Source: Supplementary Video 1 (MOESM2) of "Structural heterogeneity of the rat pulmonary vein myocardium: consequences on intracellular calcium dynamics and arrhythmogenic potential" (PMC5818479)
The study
The authors isolate cardiomyocytes from the pulmonary veins, left atrium and left ventricle of adult male Wistar rats, and examine their tubular membrane networks, the positions of calcium channels and ryanodine receptors, and intracellular calcium signals.

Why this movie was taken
Line scans sample only one line across a cell, so fast two-dimensional confocal recordings were made of a central plane of single pulmonary vein cardiomyocytes. The living cell is loaded with the calcium dye Fluo-4 AM (brighter when calcium rises), superfused with Tyrode's solution at 32 °C and field stimulated (1 Hz, 2 ms pulses). The frames are pseudo-coloured, presumably by fluorescence intensity; no colour key is given. Single panel, no printed clock or scale bar. Acquisition was at 270 to 550 frames per second, and playback is slowed 20 times; the exact rate for this cell is not stated. Pixel size at acquisition was 310 nm; whether the file keeps it is unsure.

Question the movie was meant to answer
How does calcium change over space and time across the plane of this cell when it is electrically stimulated?

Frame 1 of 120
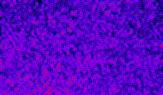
The pulmonary vein cardiomyocyte appears to be in diastole, with calcium release largely shut. Fluo-4 fluorescence is low across the whole plane, and its fine graininess looks more like photon noise at short exposures than organised release. The signal rises gently toward one end of the field, but no cell outline stands out, so uneven background or illumination explains the gradient better than locally higher calcium. A few bright specks, the clearest at one edge of the imaged area, are too small and isolated in a single frame to call calcium sparks.

These cells form the muscle sleeve around the pulmonary veins. In heart muscle generally, an action potential opens L-type calcium channels in the surface membrane and any tubules, and the small influx triggers ryanodine receptors on the adjoining sarcoplasmic reticulum to release much more. The calcium activates the myofilaments, then SERCA and the sodium-calcium exchanger remove it.

Where tubules carry L-type channels deep into the cell, release can begin almost everywhere at once. Where they are sparse, it begins at the periphery and must spread inward from one ryanodine receptor cluster to the next. The field stimulus tests which pattern this cell follows. This resting frame shows no tubules or sarcomeric striping, so it cannot yet predict the answer.

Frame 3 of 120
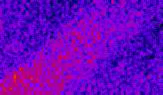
The cardiomyocyte has begun to release calcium, and the release is uneven. Fluo-4 first brightens faintly at the end that was already slightly stronger, which I will call the near end. It then rises along a broad oblique band, strongest there and weaker toward the far end, while two opposite corners stay near resting level. The rise persists and strengthens across consecutive frames, unlike the earlier flicker.

The trigger is probably the field-stimulated action potential, with L-type calcium influx opening nearby ryanodine receptors. If these frames are consecutive acquisitions, only several milliseconds have passed. A calcium wave, typically about 0.1 mm/s in heart cells, would then advance less than a micrometre, so the band's near-simultaneous rise favours many release sites triggered together. The near end's head start is only about a frame or less, so it could also arise if the microscope scans that end slightly later within each frame.

The quiet corners could be cytoplasm where release lags, or space outside an obliquely lying cell. The latter would mean my first note wrongly assumed the cell filled the field. Without visible membranes, I cannot yet say whether tubules or surface membrane set this pattern.

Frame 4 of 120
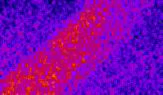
The cardiomyocyte's calcium release is strengthening and filling in along the oblique band. In the previous frame Fluo-4 was strongest at one end; now the far end has risen too, joining it in one elevated strip. If these frames are consecutive acquisitions, that is only 2 to 4 ms, so the action potential probably recruited ryanodine receptor clusters along the length almost together, with a small lag or weaker early release at the far end.

Across the band, calcium does not show a clean edge-first pattern. Bright patches line one margin in the far half but lie through the interior in the near half. This would fit internal release sites beside tubules in some regions and surface-triggered release in others, though the noise makes that a guess.

The sharper margin is probably the cell border, strengthening the view that the quiet corner beyond it lies outside the cell. The opposite side fades gradually, so it could still contain late-releasing cytoplasm or out-of-focus light.

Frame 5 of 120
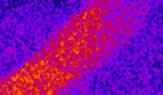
The cardiomyocyte is still on the steep upstroke of its calcium transient, with release outpacing removal across the whole band. Fluo-4 rises along both halves but most at the near end, where high calcium now spans almost the full width. Ryanodine receptors there probably opened earlier, in greater numbers or from a fuller store, although thicker cytoplasm or more dye could look the same.

In the far half, bright patches now occupy the interior as well as the margin. The edge-lined pattern I described there has not held. It was either noise or a brief lead by the edge, and no inward-moving front is resolved.

The cytoplasm flanking the far half rises more weakly, which fits sparser or later release, or a cell edge tapering out of focus. Beyond it, the corner shows no rise above flicker while its boundary with the near half sharpens, so that corner too is probably outside the cell rather than late-releasing cytoplasm.

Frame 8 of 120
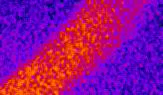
The cardiomyocyte is still releasing calcium faster than it removes it, and the far half is catching up. Fluo-4 was already high at the near end and gains less there, while the far half fills in until one nearly continuous strip of high calcium runs along the cell. This weakens the idea that the far half simply has less dye or a poorer store; at least part of its early deficit was probably later or slower recruitment of ryanodine receptors.

Across the far half, the interior is now brightest and both margins are weaker. With no dark core left to fill, release probably occurs at internal sites, perhaps beside tubules, although tapering edges would also look dimmer. The fading flank brightens too, so it is probably cytoplasm; its apparent widening could be the same rise everywhere rather than a travelling front.

The cell's outline does not clearly shift, so no contraction is detectable yet, as expected if myofilament shortening lags calcium.

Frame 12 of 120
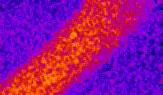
The cardiomyocyte is nearing the peak of its calcium transient, with release and removal coming closer to balance. Fluo-4 stays high along the near half and gains little. The far half still fills in modestly, so its brightness now almost matches the near end. That further suggests the far half's early deficit was mostly a lag in release. These four frames span roughly 7 to 15 ms if acquisition was continuous. The slowing probably reflects ryanodine receptors closing as their stores drain while calcium spreads between release sites, though dye approaching saturation could also flatten the rise.

The dimmer flank beside the far half gains scattered higher signal but stays below the interior, with no front crossing it. This supports weaker release or a tapering edge over an inward-moving wave. A compact bright spot inside the far half appears in only one frame, so it is not a convincing local release event. Any shift of the margins is within their flicker, so contraction remains undetected.

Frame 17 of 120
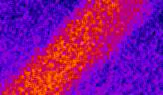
The cardiomyocyte has reached the crest of its calcium transient and is just tipping into decline. Fluo-4 is at its fullest early in the interval, when high calcium spans most of the far half. It then thins modestly there, mainly on the side of the dimmer flank, while the near half holds until the last frame and then dips too. If acquisition was continuous, the interval lasted roughly 9 to 19 ms, so this is slow beside the upstroke.

Most ryanodine receptors have probably closed, letting SERCA and, to a lesser extent, the sodium-calcium exchanger catch up. Calcium binding to buffers and diffusing toward less active cytoplasm could also lower the local signal. The flank may fade first because it released less, or because a tapering edge drops below the high-calcium range sooner. No inward front appears.

The near half is beginning to move: both its borders slide slightly toward the side of the dim flank, by about half a micrometre if the original pixel size holds, while the far half stays put. Because both borders go the same way, dimming edges cannot explain it. Some 20 to 55 ms after the rise began, this is probably early contraction swinging one part of the cell.

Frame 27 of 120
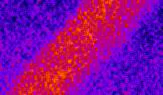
The cardiomyocyte has moved from the crest of its calcium transient into early decline, with removal now outpacing release. Fluo-4 holds just below its fullest for the first few frames, so the modest thinning I took for possible decline was real. Brightness then falls gradually in both halves, leaving sparser high signal in the interior and around the near end.

If acquisition was continuous, this took about 18 to 37 ms, yet calcium remains well above rest. The upstroke needed less time for a much larger change, as expected when many ryanodine receptors open together but SERCA pumps calcium back more slowly, aided by the sodium-calcium exchanger. Dye unbinding may slow the apparent fall further.

The decline looks broadly shared, with no clearing front, suggesting removal throughout the cell. The near half keeps sliding toward the side of the dim flank, both borders together. It has now moved more than a micrometre, approaching 2, since the upstroke if the original pixel size holds, while the far half has barely moved. The cell is therefore swinging rather than narrowing, as one contracting against uneven attachment to the dish would probably do.

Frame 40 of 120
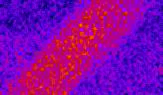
The cardiomyocyte is now clearly in the decay phase of its calcium transient, with removal exceeding any remaining release. Fluo-4 holds for the first few frames and then falls gradually in both halves, leaving scattered high signal in the interior, still far above rest. If acquisition was continuous, this took about 24 to 48 ms.

Both halves have fallen to about two-thirds of their peak rise. The near end led the upstroke but does not lag or lead in this decay, so early release there left no proportionally larger calcium load. Diffusion and similar SERCA uptake in both halves, aided by the sodium-calcium exchanger, would explain that. The margins stay dimmer without a clearing front moving inward.

Roughly 70 to 140 ms after the rise began, shortening would usually be under way in rat heart cells. The near half holds the sideways position it swung to, close to 2 micrometres from where it lay in the upstroke, and does not yet swing back, consistent with sustained contraction. Shortening along the axis cannot be read, because both ends lie outside the field.

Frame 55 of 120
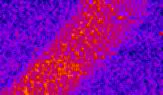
The cardiomyocyte's calcium decay has stalled and partly reversed, at least by this measure. Fluo-4 dips soon after the last note, then recovers over several frames by about a tenth of the peak rise, in both halves and the middle alike. The near half ends with denser high signal than it began.

A late or repeated release by ryanodine receptors could explain this, but no sharp second upstroke, discrete spark or travelling wave appears. A likelier guess is contraction: roughly 95 to 195 ms after the rise began, if acquisition was continuous, shortening could thicken the cell or carry it through the focal plane, raising fluorescence without raising calcium.

The margins offer modest support. The near half keeps the sideways position it had already reached, and the band looks about half a micrometre wider than before the rebound, if the original pixel size holds. That widening is close to the limit of what this noise allows, so movement through focus is likely but a real calcium increase is not excluded.

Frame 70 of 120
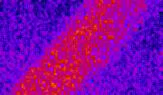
The cardiomyocyte's calcium decay resumes weakly, with removal again exceeding supply mainly in the far half. Fluo-4 stays high for roughly the first third of the interval, then falls in the far half from almost four-fifths to about seven-tenths of its peak rise, while the near-half interior hardly changes. The stall I described is therefore ending, and this slow decline gives no support to renewed ryanodine receptor release. SERCA is probably doing most of the work, with help from the sodium-calcium exchanger, yet calcium remains far above rest some 125 to 250 ms after the rise began, if acquisition was continuous.

The bright strip is still centred on the interior, with dimmer margins and no clearing front, so removal probably acts throughout the cell.

In the last few frames the cell moves again. Both borders shift toward the side of the dim flank along the whole visible length, by about 1 micrometre in the near half if the original pixel size holds, and less at the far end. A border that only dimmed would move inward, so this is true displacement, probably from contraction or relaxation pulling on a partly attached cell.

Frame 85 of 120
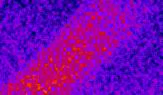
The cardiomyocyte is clearing calcium further, with the far half only slightly ahead. Fluo-4 is still high at first, then falls in both halves from about seven-tenths to about half of the peak rise, leaving only scattered high signal in the far half while the near end stays brightest. If acquisition was continuous, this took about 28 to 56 ms, ending roughly 150 to 305 ms after the rise began.

SERCA, aided by the sodium-calcium exchanger, is probably lowering calcium throughout, since no clearing front crosses the cell. The near end could have slightly slower uptake, but most of its extra brightness resembles the resting gradient across the field, which is more likely background than calcium.

The main mechanical event falls here. The whole visible cell continues its shift toward the dim flank's side for about six frames, then swings back within about five more, roughly 9 to 19 ms. The near half returns by about 2 micrometres if the original pixel size holds, the middle by less and the far end least, with both borders moving together. Coming this late, the return is probably relaxation of a cell held more firmly at one end, although a disturbance of the bath could also push it.

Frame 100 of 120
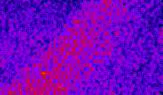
The cardiomyocyte is well into late calcium clearance, with removal still exceeding supply and both halves moving toward rest. Fluo-4 falls unevenly: the far half thins first, the near half recovers for a frame about two-thirds of the way through, then it too loses most of its high signal. Both halves end with a little over a third of their peak rise, so calcium remains above diastolic level some 180 to 360 ms after the rise began, if acquisition was continuous.

The two halves are now almost equal in proportion, as expected from similar SERCA uptake. The near end's remaining brightness advantage therefore says little about calcium and mostly repeats the gradient already present at rest.

A compact bright spot in the near half appears only in the last frame, so it is not a convincing calcium spark. Early in the interval the cell shifts once more toward the dim flank's side, by about 1 micrometre in the near half if the original pixel size holds, and then eases partly back there. This smaller displacement, after the main return, could be uneven late relaxation or settling of the loosely held cell.

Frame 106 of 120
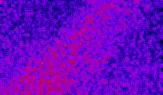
The cardiomyocyte continues to clear calcium, slowly and with much flicker. Fluo-4 signal thins along the far half, and the near half keeps a little more high signal until the last frame, when it too is sparse. If acquisition was continuous, this took only about 11 to 22 ms and ends some 190 to 380 ms after the rise began. The strip still stands out, so calcium has probably not reached its diastolic level.

SERCA typically pumps more slowly as cytosolic calcium falls, which would give such a gradual tail, with the sodium-calcium exchanger helping. The residual signal follows the cell interior, and no clearing front crosses it.

The compact bright spot in the near half does not persist at its site; other specks appear nearby in following frames. A calcium spark usually lasts tens of milliseconds and would have spanned several frames, so this was probably noise.

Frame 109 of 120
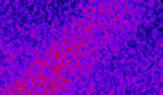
The cardiomyocyte shows no change in calcium beyond flicker over these three frames, only about 5 to 11 ms if acquisition was continuous. Fluo-4 in the near half brightens briefly in the first new frame and drops back, so the sparseness I read there last time was at least partly noise. The strip still stands out along the cell interior, slightly stronger toward the near end, so calcium probably remains above its diastolic level.

A pause this short does not mean that clearance has stopped. SERCA and the sodium-calcium exchanger are probably still lowering calcium, but near the end of the transient the fall per frame is too small to resolve. The largest differences lie in the dim region beyond the flank, probably outside the cell, which suggests that noise now rivals the calcium signal. No bright site persists, so spontaneous ryanodine receptor release is not detected.

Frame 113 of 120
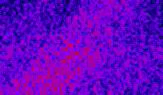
The cardiomyocyte is still in the slow tail of its calcium transient, with any further clearance barely larger than the noise. Fluo-4 in the near half stays fairly high for two frames and then thins slightly. The far half fades, recovers and fades again, so only a weak downward drift is credible over these 7 to 15 ms, if acquisition was continuous. The strip along the interior still stands out, so calcium probably remains above its diastolic level.

A loose group of brighter points near the middle of the cell appears in the last frame only, so it is not yet evidence of ryanodine receptors reopening.

About 200 to 410 ms have passed since the rise began, less than half of the 1 s pacing cycle. The next stimulus is therefore not due, and SERCA and the sodium-calcium exchanger would still have time to finish lowering calcium before it.

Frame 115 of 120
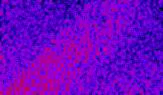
The cardiomyocyte shows no net change in calcium over these two frames, about 4 to 7 ms if acquisition was continuous. Fluo-4 in the near half brightens for one frame and partly falls back, while the far half dips in that same frame and then recovers. Opposite swings this brief are probably noise rather than calcium moving between the halves.

The loose group of brighter points near the middle of the cell has not held its place. The strongest points in the next frame lie closer to the near end, and by the last frame they are scattered. Ryanodine receptors reopening there would probably have left a local rise lasting several frames, so that reading loses support.

The interior strip still stands out, with roughly a fifth to a quarter of its peak rise left, so calcium is probably still above diastolic level, with SERCA and the sodium-calcium exchanger removing it too slowly to resolve here. The strip is strongest toward the near end, but the gradient already present at rest may explain much of that.

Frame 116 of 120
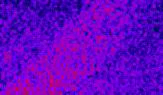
The cardiomyocyte shows no resolvable change in calcium over this single frame, about 2 to 4 ms if acquisition was continuous. Fluo-4 thins along the near half's outer border, on the side facing the quiet corner, while small bright points appear elsewhere in the interior. The transient has taken hundreds of milliseconds to decline, so SERCA and the sodium-calcium exchanger should remove only a small fraction of the remaining excess in one frame. A patchy loss this abrupt is therefore more likely noise than local clearance or a border drawing inward as the cell relaxes.

A compact bright spot toward the near end could be a calcium spark just starting, but one frame cannot separate that from the specks that have already failed to persist. The interior strip still stands out, strongest toward the near end, so calcium probably remains above its diastolic level by a modest fraction of the peak rise.

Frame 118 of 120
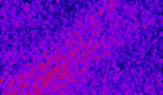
The cardiomyocyte shows no net calcium change over these two frames, about 4 to 7 ms if acquisition was continuous. Fluo-4 in the far half thins for one frame and partly recovers, and the near half ends slightly denser in high signal. The near half's outer border, which had just thinned, fills back in a little, supporting my reading of that loss as noise rather than local clearance or relaxation.

The compact bright spot toward the near end does not persist at its site. Other points appear around it instead, so it was probably not the start of a calcium spark.

The interior strip still stands out, strongest toward the near end, so calcium probably remains above its diastolic level by a modest fraction of the peak rise. SERCA and the sodium-calcium exchanger are probably still removing it, but too little per frame to see. The largest differences again lie in the dim region beyond the flank, where noise dominates.

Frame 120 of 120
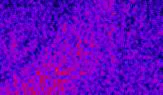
The cardiomyocyte ends the recording in the late tail of its calcium transient, with no firm net change over these last two frames, about 4 to 7 ms if acquisition was continuous. Fluo-4 in the near half thins and then partly recovers, while the far half ends slightly sparser; both swings are within the flicker. A short row of bright points across the near half appears only in the last frame, so it cannot be tested as renewed ryanodine receptor release.

About a fifth of the peak rise remains in the far half and about a quarter in the near half, so SERCA and the sodium-calcium exchanger have not restored the opening level some 210 to 440 ms after the rise began.

Over the whole transient, calcium reached half its rise within about half a frame along the visible length and across its width, then declined slowly. The centre did not wait for the edge. That favours release triggered at internal sites as well as the surface, probably beside tubules, which are reported in rat pulmonary vein cells (PMC6628582), but no membranes are labelled here. The cell also moved: both borders swung sideways together by several micrometres and largely returned, probably with contraction and relaxation, although shortening along its axis was not visible.

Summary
This pulmonary vein cardiomyocyte produces one calcium transient. The field-stimulated action potential probably opened L-type channels, whose small calcium influx triggered ryanodine receptors to release much more from the sarcoplasmic reticulum. Calcium is at its resting level in frame 1, starts to rise in frames 2–3 along an oblique strip of cell, reaches half its rise between frames 3 and 4 almost everywhere, and crests around frames 9–16. It falls to about two-thirds of the peak rise by frame 40, rebounds by about a tenth around frames 45–60, then falls to about half by frame 85. By frame 120 about a fifth to a quarter remains.

If acquisition was continuous at 270–550 frames per second, frames 3–12 lasted about 16–33 ms and the decline from frame 17 to the end about 190–380 ms. Fast release and slow removal fit many ryanodine receptors opening together, followed by SERCA uptake aided by the sodium-calcium exchanger. These molecules are known from other work; the movie reports only Fluo-4.

The cell also moves. Its near half slides sideways by almost 2 µm (if the original pixel size holds) over frames 10–28 while the far half stays put. The whole visible length then shifts further in frames 67–76 and swings back by frame 82. Contraction and relaxation are the probable cause. No inward wave or convincing spark appeared, but the noise would hide sparks smaller than about a third of the whole-cell rise.

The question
The movie answers the question for one beat. In time, calcium rises steeply (frames 2–12), crests briefly, and declines over hundreds of milliseconds (frames 17–120). In space, the rise is nearly synchronous: edge and centre reach half their rise within about 0.2 frame of each other, and the near end leads the far end by at most half a frame, about 2 ms. The far end only completes its rise a few frames later. In the study's "U-shaped" video, by contrast, the edge reaches half its rise about 20 frames before the core, so an edge-first pattern of that size would have been seen here. This favours release at internal sites, probably beside tubules, which rat pulmonary vein cells are reported to have (PMC6628582). Membranes are unlabelled, the exact frame rate is unknown, and one transient cannot show whether the pattern repeats.

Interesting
1. The near end started slightly ahead, and the far end took longer to fill (frames 5–10). Fewer or more slowly recruited release sites at the far end could explain this. I am moderately sure of the slower filling. I am unsure of the head start, because line-by-line scanning within a frame could produce it. Rotating the scan direction, then staining tubules and ryanodine receptors in the same cell, would test it.

2. The decline paused and partly reversed around frames 45–60, everywhere in the cell. The cell was already displaced by then, so thickening or a change of focus during contraction is likelier than renewed release. My confidence is moderate. A myosin inhibitor such as blebbistatin, with a calcium-insensitive reference dye, would separate the two.

3. The near half swung further than the far half, and the largest return took only about five frames (77–82). This could mean the cell is held more firmly beyond the far end, or that a late disturbance of the bath moved it. I am sure of the displacement, less of its cause. Imaging the whole cell with bright-field sarcomere tracking over several beats would test this.

